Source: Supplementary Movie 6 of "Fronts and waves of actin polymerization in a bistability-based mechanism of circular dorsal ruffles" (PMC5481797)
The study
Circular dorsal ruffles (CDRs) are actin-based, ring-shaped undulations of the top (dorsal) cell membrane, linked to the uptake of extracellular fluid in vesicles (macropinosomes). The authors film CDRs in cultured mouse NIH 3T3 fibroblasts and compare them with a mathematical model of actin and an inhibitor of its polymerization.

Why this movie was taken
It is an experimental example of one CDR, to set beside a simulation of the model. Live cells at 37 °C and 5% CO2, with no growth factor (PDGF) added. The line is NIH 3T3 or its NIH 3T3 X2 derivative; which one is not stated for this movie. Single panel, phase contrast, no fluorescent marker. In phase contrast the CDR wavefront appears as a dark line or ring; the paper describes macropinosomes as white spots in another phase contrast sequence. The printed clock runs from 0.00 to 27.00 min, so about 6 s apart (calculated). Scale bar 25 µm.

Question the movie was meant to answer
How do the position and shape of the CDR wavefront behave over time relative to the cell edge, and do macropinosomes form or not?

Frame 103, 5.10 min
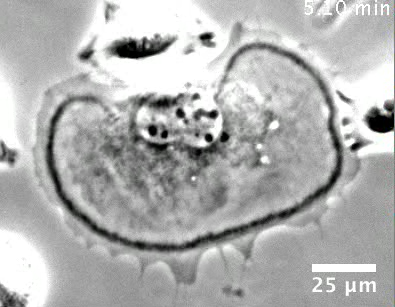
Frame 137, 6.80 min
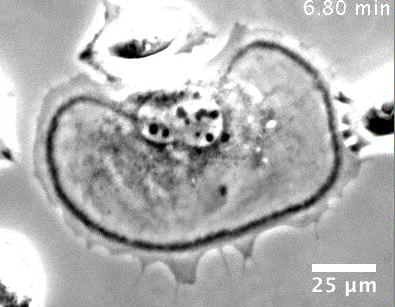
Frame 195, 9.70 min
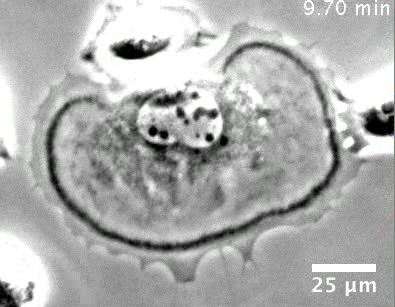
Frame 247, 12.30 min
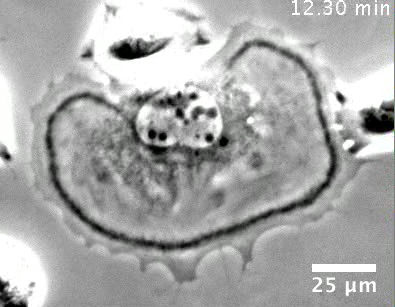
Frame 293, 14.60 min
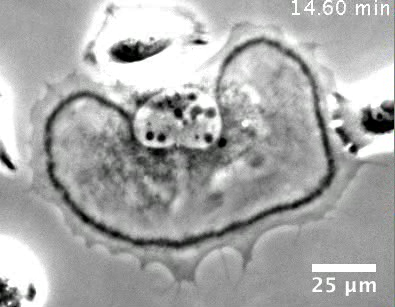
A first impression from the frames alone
The two free arms tend to exchange length, as if drawing on a shared limited supply. Seen: one arm often regains the nuclei as the other loses them. The right arm fades and the left extends at about 5.4-6.8 min; the right retracts and the left rebuilds at 17.1-17.9 min; the left leaves and the right arrives at 23.7-24.5 min; the right fades and the left restarts at 25.9-26.2 min. Both made contact together at about 14-15.6 min, and both were short at about 9.7 min, so the alternation is imperfect. Inference: the notes treat each arm as a separate refractory cycle, but a wave-pinning system with a conserved, fast-diffusing pool (an inactive GTPase, actin monomer or membrane area) would make one end grow as the other shrinks. Refractory recovery would set a local delay and give no systematic anticorrelation. Four swaps are too few to separate coupling from chance.

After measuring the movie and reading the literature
Ruffle arms flicker; trading length not shown
In one filmed cell, the two open ends of an actin ruffle stuck near the cell edge lengthen and fade repeatedly, but over the whole film they do not trade places more often than two unrelated signals would, so this film does not show them sharing one limited supply.

The decisive tests, inhibiting one arm or simulating the model with a gap at the nucleus, cannot be run here, and no other opened movie has two free ends (0 of 3). What follows is one cell.

This fibroblast carries a circular dorsal ruffle stuck just inside the cell edge, open at the top where the nuclei lie. The first reader saw one arm lengthen as the other faded and proposed a shared limited supply.

The events are there. Tracing both arms as dark ridges gives opposite signs in 4 of 4 of the reader's windows, though only 1 of 4 shows a clear change in both arms. The later three are visible by eye. In the first, the right arm stays faint after a drifting object has passed.

The tendency is not shown. An automatic count finds 5 swaps and 3 joint moves, where unrelated signals of the same smoothness give about 7 of each. Both arms strengthen together at 12.5-14 min and weaken together at 15-17 min, the left arm's largest fall. Whole-film correlation is -0.10 (p about 0.3), and +0.03 over the reader's own window. By thirds it is -0.43, +0.49 and -0.38. Even 17-27 min, which looks most like alternation, gives -0.19.

Some measurements lean the other way. Raw tip positions correlate at -0.25 to -0.39, p as low as 0.05, weakening after slow trends are removed. A 2.8 min lag gives -0.57, but p is 0.20 after searching lags. Halo affects the right arm's contrast, though correcting for it makes the arm-arm correlation positive.

The film holds few independent excursions. Coupling of -0.7 would have been detected 98% of the time, -0.5 59%, and -0.3 27%. So a strong zero-lag trade-off is unlikely in this cell; weak or delayed coupling is untested.

My reading, inferred, is local flicker at each end near the nuclear region, about 70% likely. The authors state that these ruffles can reverse at the nucleus and tend to avoid it, although the left arm here runs over it at about 20-24 min.

The source paper shows this cell in Fig. 6c-d, sampling one line across the lower rim, not the ends. The same group had already tied stalled, oscillating ruffles to a limited resource and wave pinning in 2015. What remains new is only the arm-to-arm question, and it came out negative. I score it low.

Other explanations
1. Shared conserved pool making the ends trade, about 10%. For: opposite signs in 4 of 4 windows picked by eye; borderline tip correlation; the authors' model conserves actin and their 2015 paper argues for a limiting species. Against: swaps no more frequent than chance, 2 large joint moves, and no significant trade between either arm and the rest of the ring (lowest: left arm v. left rim -0.27 to -0.30, p=0.11-0.14; others up to +0.49). Undetrended, the left arm is negative against left rim (-0.66) and bottom rim (-0.48), but these share slow trends.
2. Weak, intermittent or delayed coupling, about 15%. Lagged r=-0.57, p=0.20; low power for weak effects.
3. Optical causes (halo, focus) of the arm changes, about 5%. Right-arm strength follows the outer background (+0.56; 26% of pixels there saturated). Correcting for background gives arm-arm r=+0.33, and for bottom-rim contrast +0.05, so optics do not hide a negative correlation in these tests, but halo may contribute to some right-arm fading.

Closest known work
Nearest: PMC4289068 (opened at keyword passages), same group, NIH 3T3 X2. Same: CDRs stalled near cell edges that oscillate locally; explicit link to wave pinning with a limited resource; actin named as a possible limiting species; nucleus avoidance. Differs: evidence is CDR area v. velocity and actin depletion; the two ends of one open ring are not compared in what I read. Left as new: only the arm-to-arm question, which came out negative here.
PMC5481797 (opened): source paper, mass-conserving model with pinning; no end-to-end analysis.
PMC7616836 (opened at passages): stalled-wave model for Dictyostelium cups; no competition between two ends in what I read.
Six searches showed no paper on alternating free ends of a CDR; titles and openings only.

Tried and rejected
A check failed on a keyword and was rerun as a check. Tip position as sole readout rejected because the nucleus caps it; a fixed band was added. The first swap count used surrogates with edge jumps; repeated with mirrored surrogates matched in roughness, same conclusion. Debris masking of the 5.4 min fade rejected. Halo and focus as hidden causes of a near-zero correlation rejected. Fixed bins along the arms gave r from -0.26 to +0.36. Arm-to-rim redistribution not significant after detrending. A post hoc late window (17-27 min) gave only -0.19.

